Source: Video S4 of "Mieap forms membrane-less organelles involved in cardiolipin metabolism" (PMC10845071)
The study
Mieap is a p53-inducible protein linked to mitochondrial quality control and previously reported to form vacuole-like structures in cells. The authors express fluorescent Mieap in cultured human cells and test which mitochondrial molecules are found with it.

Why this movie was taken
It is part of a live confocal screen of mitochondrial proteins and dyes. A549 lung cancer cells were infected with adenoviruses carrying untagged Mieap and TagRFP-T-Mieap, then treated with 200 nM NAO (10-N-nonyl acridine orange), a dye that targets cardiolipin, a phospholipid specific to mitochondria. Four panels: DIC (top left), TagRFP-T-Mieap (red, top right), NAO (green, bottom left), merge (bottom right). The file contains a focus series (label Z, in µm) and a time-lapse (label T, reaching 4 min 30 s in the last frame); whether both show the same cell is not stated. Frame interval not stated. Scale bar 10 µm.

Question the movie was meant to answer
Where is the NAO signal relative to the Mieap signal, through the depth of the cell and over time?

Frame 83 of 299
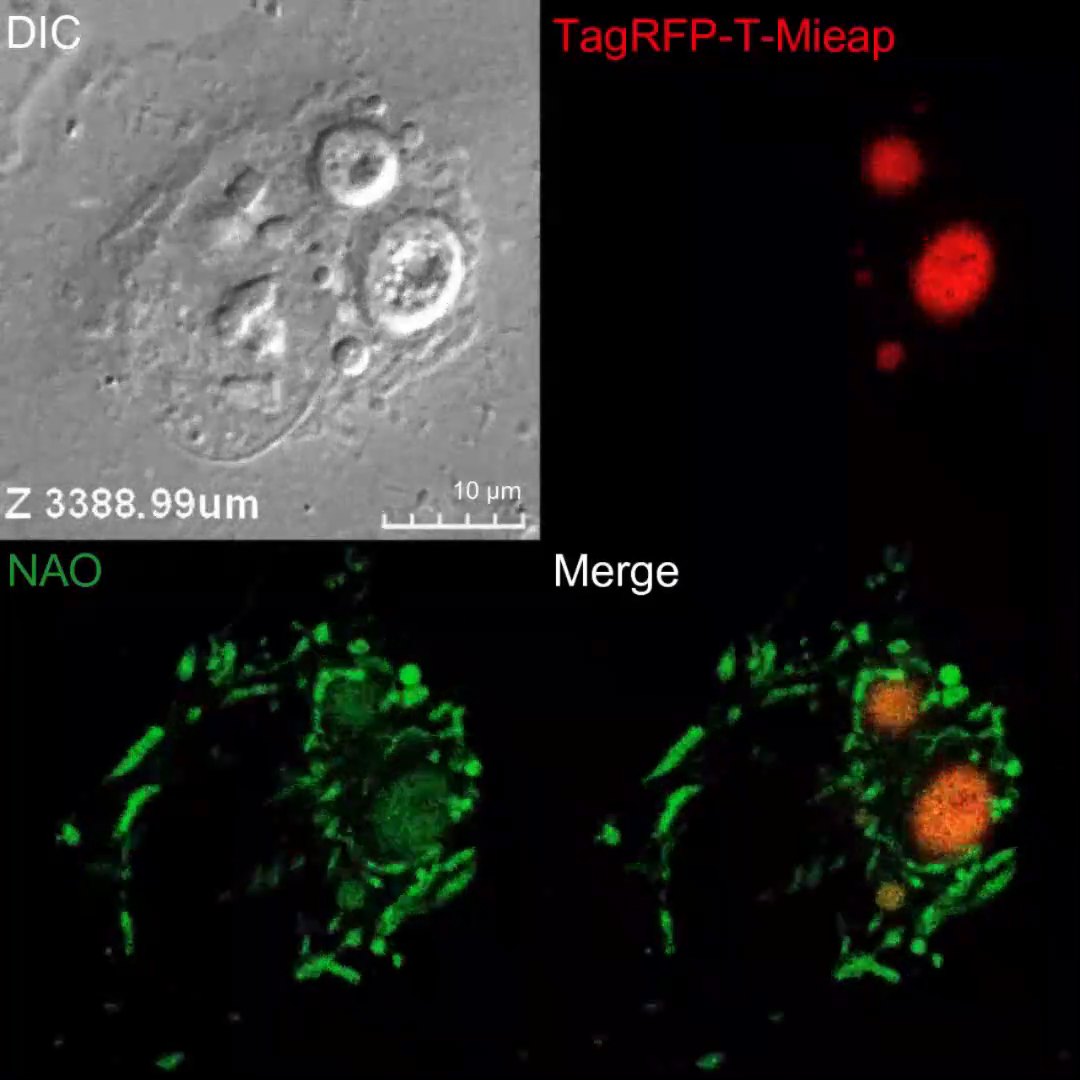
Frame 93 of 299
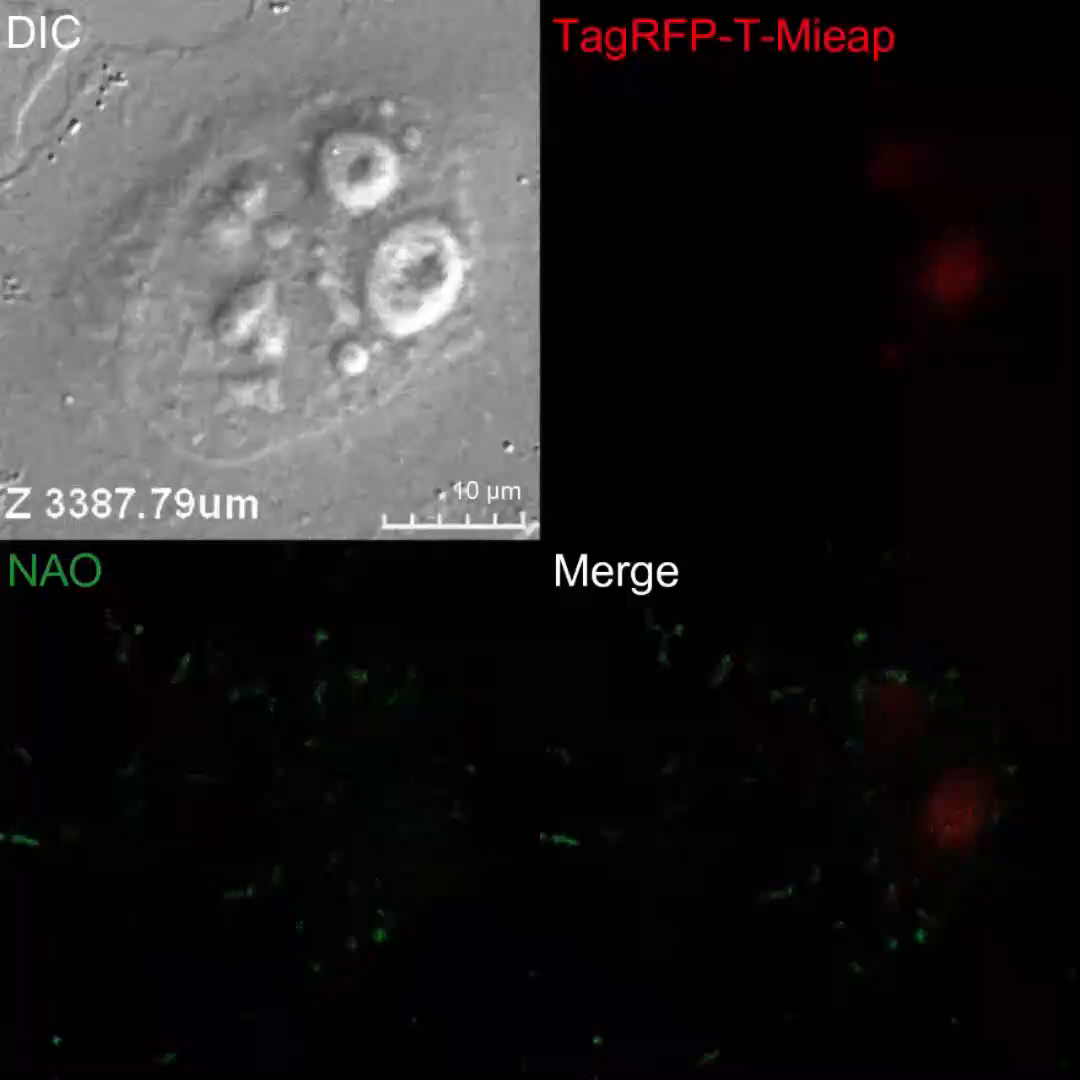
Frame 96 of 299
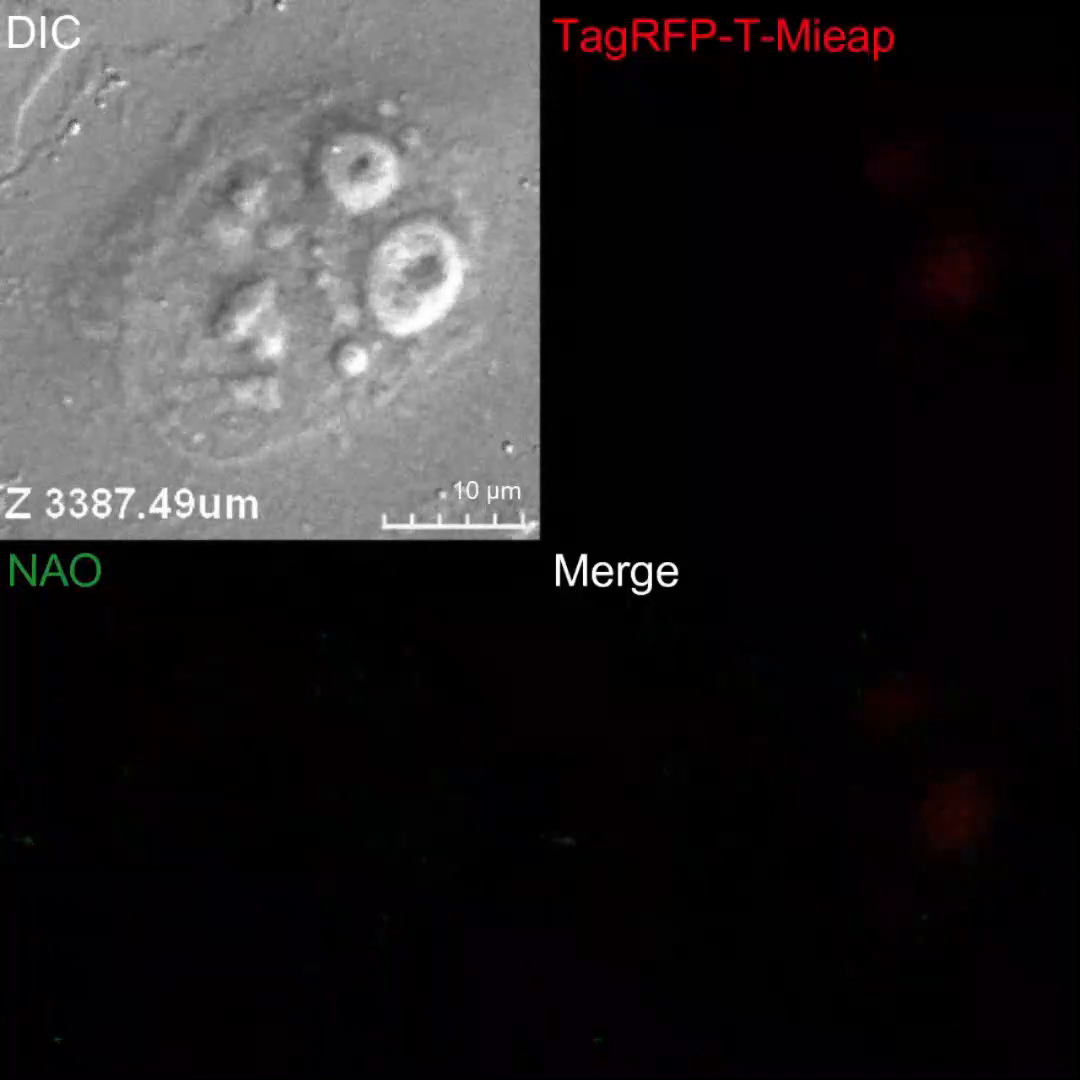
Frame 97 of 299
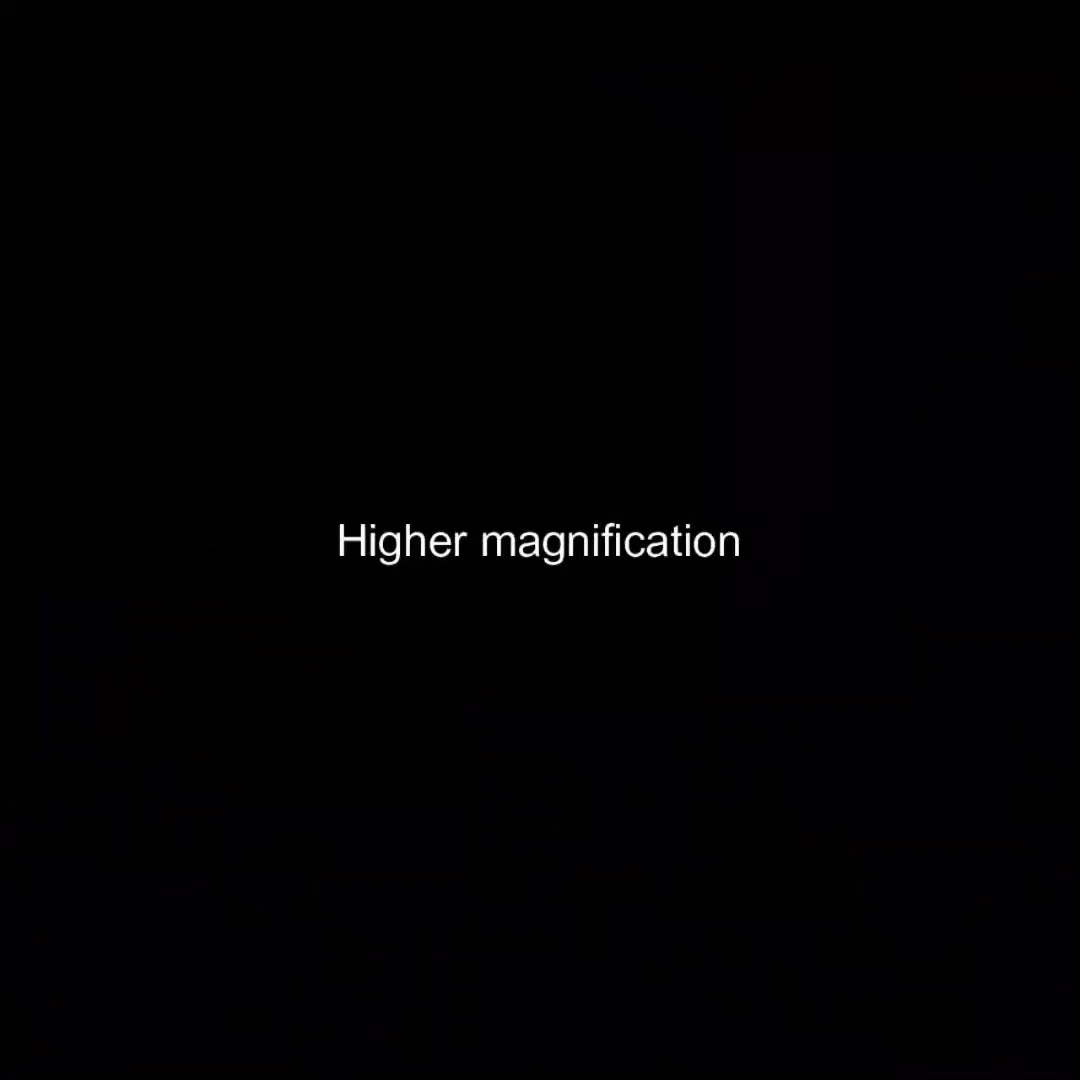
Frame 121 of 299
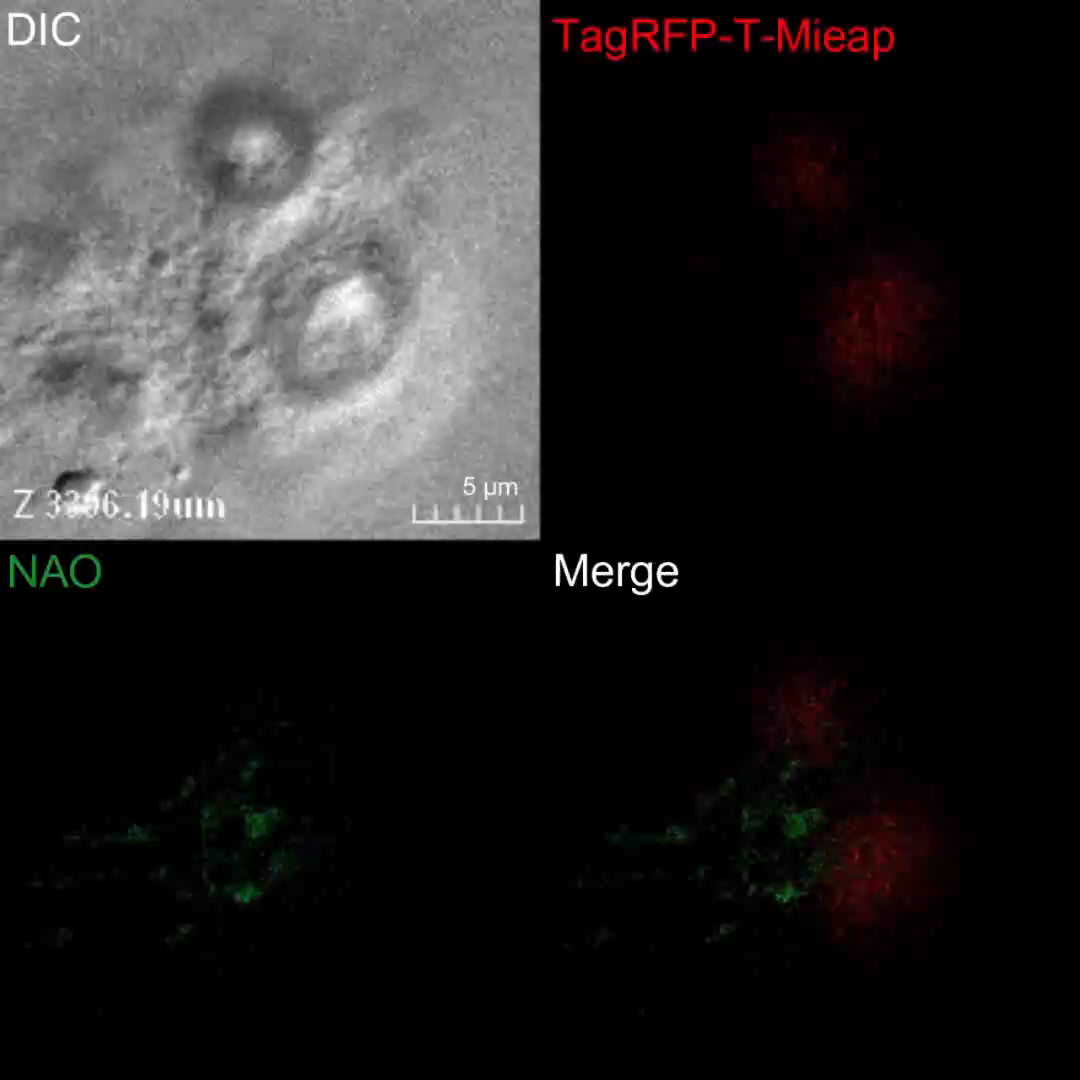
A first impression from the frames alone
Pockets form a rosette around one dominant pocket, and the pocket-free rim roughly coincides with the NAO-enriched outer layer. Seen: in DIC each large body has one main spherical pocket with many small, similar-sized beads around it, leaving an outer rim without visible pockets. The earlier notes measured NAO relative to Mieap as strongest in this outer region. The notes do not connect the two patterns. Inference: the bodies may have radial layers, with outer material that is lipid-richer or younger and an inner zone where a second phase separates. Small pockets near the surface may instead drain out, or unresolved pockets may dilute NAO in the core. The same arrangement in two bodies makes chance less likely, but they share one cell.

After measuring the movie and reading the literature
Pocket ring real; dye rim partly pocket dilution
In both large Mieap droplets of one cell, small holes ring one big hole, as in two droplets in the paper's electron micrographs, but the brighter dye rim is clear in only one of three droplets measured and roughly half of it disappears in most planes once visible holes are left out.

Mieap makes large droplets inside mitochondria, with Mieap-free pockets. The first reader saw small pockets ringing a dominant one, and NAO strongest in the outer layer, and proposed radial layers. The decisive tests, deconvolved raw stacks of many NAO-stained rosette droplets, cannot be run here.

The rosette is real in both large droplets of the focus-series cell (2 of 2). The larger (7.1-7.4 µm) has a 2.7-3.0 µm main pocket and 17-25 detected beads per plane. The paper's electron micrographs show the same layout in two droplets, Fig. S1C right and S1D, though the text describes only two phases. The pocket-poor rim is a trend: beads near the surface are fewer than chance in 12 of 12 body-planes, but once centres must lie at least 0.35 µm deep, depth differs significantly in only 2 of 12.

The NAO rim is clear in one of three droplets measured. In the larger droplet green falls 46-55% from rim to interior in five planes. Leaving out columns with a detected bead or hole reduces this to 19-29% in four of the five, but barely changes the fifth (44%). The fall therefore survives in every plane tested, and at equal displayed red the rim stays 1.23-1.40 times brighter than the ring. In the smaller droplet the masked change runs from +14% to -33% and masking does not consistently help. In the second cell, the largest droplet, without a rosette, is nearly flat, and the one published line scan shows no rim excess (Fig. 3G).

Pockets clearly lower local NAO: green is lower at beads in 32 of 36 depth bins, higher in 4. Dilution by pockets therefore accounts for a good part of the larger droplet's rim. Whether unresolved pockets, such as those below 0.2 µm in EM, account for the rest is inference. Incomplete dye loading is an open rival: in the second cell droplet NAO rose 52 to 95 while a mitochondrial region rose 94 to 101, but red rose as well. Inward blur from surrounding membranes may add to the outermost 0.3 µm. Real layering is not excluded; nothing shows the rim is younger.

The nearest paper is the source itself. Trapped droplets that merge (PMC9908939) and vacuoles that burst at the surface (PMC10275875) are known in other condensates; this movie follows no pocket birth or loss, so neither is shown here. What remains new is small: bead depth counts, and a residual dye gradient in one droplet.

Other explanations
1) True radial difference in NAO or lipid within the Mieap phase (about 15%). For: residual fall in 7 of 7 large-body planes, and the equal-red excess. Against: weak and inconsistent in the small body, nearly flat in the second cell, and the one published line scan (Fig. 3G) shows NAO tracking Mieap without a rim excess. Nothing shows the rim is younger.

2) Incomplete NAO loading (about 15%). For: in the second cell (1 body) core green rises 52 to 95 while a fixed mitochondrial region goes 94 to 101. Against: red rises too (140 to 199), so focus or display drift contributes, and the profile stays nearly flat as NAO rises.

3) Membrane NAO around the body blurred inward (about 12%). For: at red ~140 green is ~56-80 at the outer edge but ~25 at the large body's pocket edge; the paper reports NAO all round the bodies. Against: the fall continues beyond 1 µm and persists in sectors with few neighbouring mitochondria in most planes (in frame 168 those 4 sectors do not show a rim peak).

4) Absorption, scattering or NAO-to-TagRFP energy transfer (about 8%): untested.

For the pocket-poor rim: drainage at the surface versus steric exclusion; not separated by a check.

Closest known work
PMC10845071 (source, opened, nearest): same bodies and same rosette in EM (S1C, S1D), two-phase description, NAO inside the Mieap phase. Left as new: only the bead depth counts and the residual NAO fall in one body.

PMC3022033 (passages read): Mieap vacuoles contain 'clear vesicles of various sizes (small to large)' in EM; no radial analysis or NAO in those passages.

PMC9908939 (opened): trapped dilute droplets nucleate in condensates too slow to follow a composition change, then merge with each other and the outside phase; poly-rA/PEG, no lipid.

PMC10275875 (opened): vacuoles in DNA droplets pop on reaching the outer interface; enzyme-driven, in vitro.

PMC9059120 (abstract only): NAO has complex photophysics.

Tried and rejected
- Displayed green/red ratio as a concentration measure: rejected, since red blurs at the edge and barely varies inside.
- Pocket masks of a check missed part of the main pocket; replaced by local thresholds and DIC beads.
- Scale 19.4 px/µm from a partly detected scale bar; corrected.
- Loose bead detection picked up rim noise; repeated with a stricter threshold and bead-radius margin. Shallow peaks near 0.16 µm remain and may be edge false positives.
- Hole finder in other movies missed many visible holes and lacks a positive control.
- mmc9 is surface-rendered.
- My first summary called the small body nearly flat and the residual 20-27%; the full plane list does not support either wording and both are corrected here.

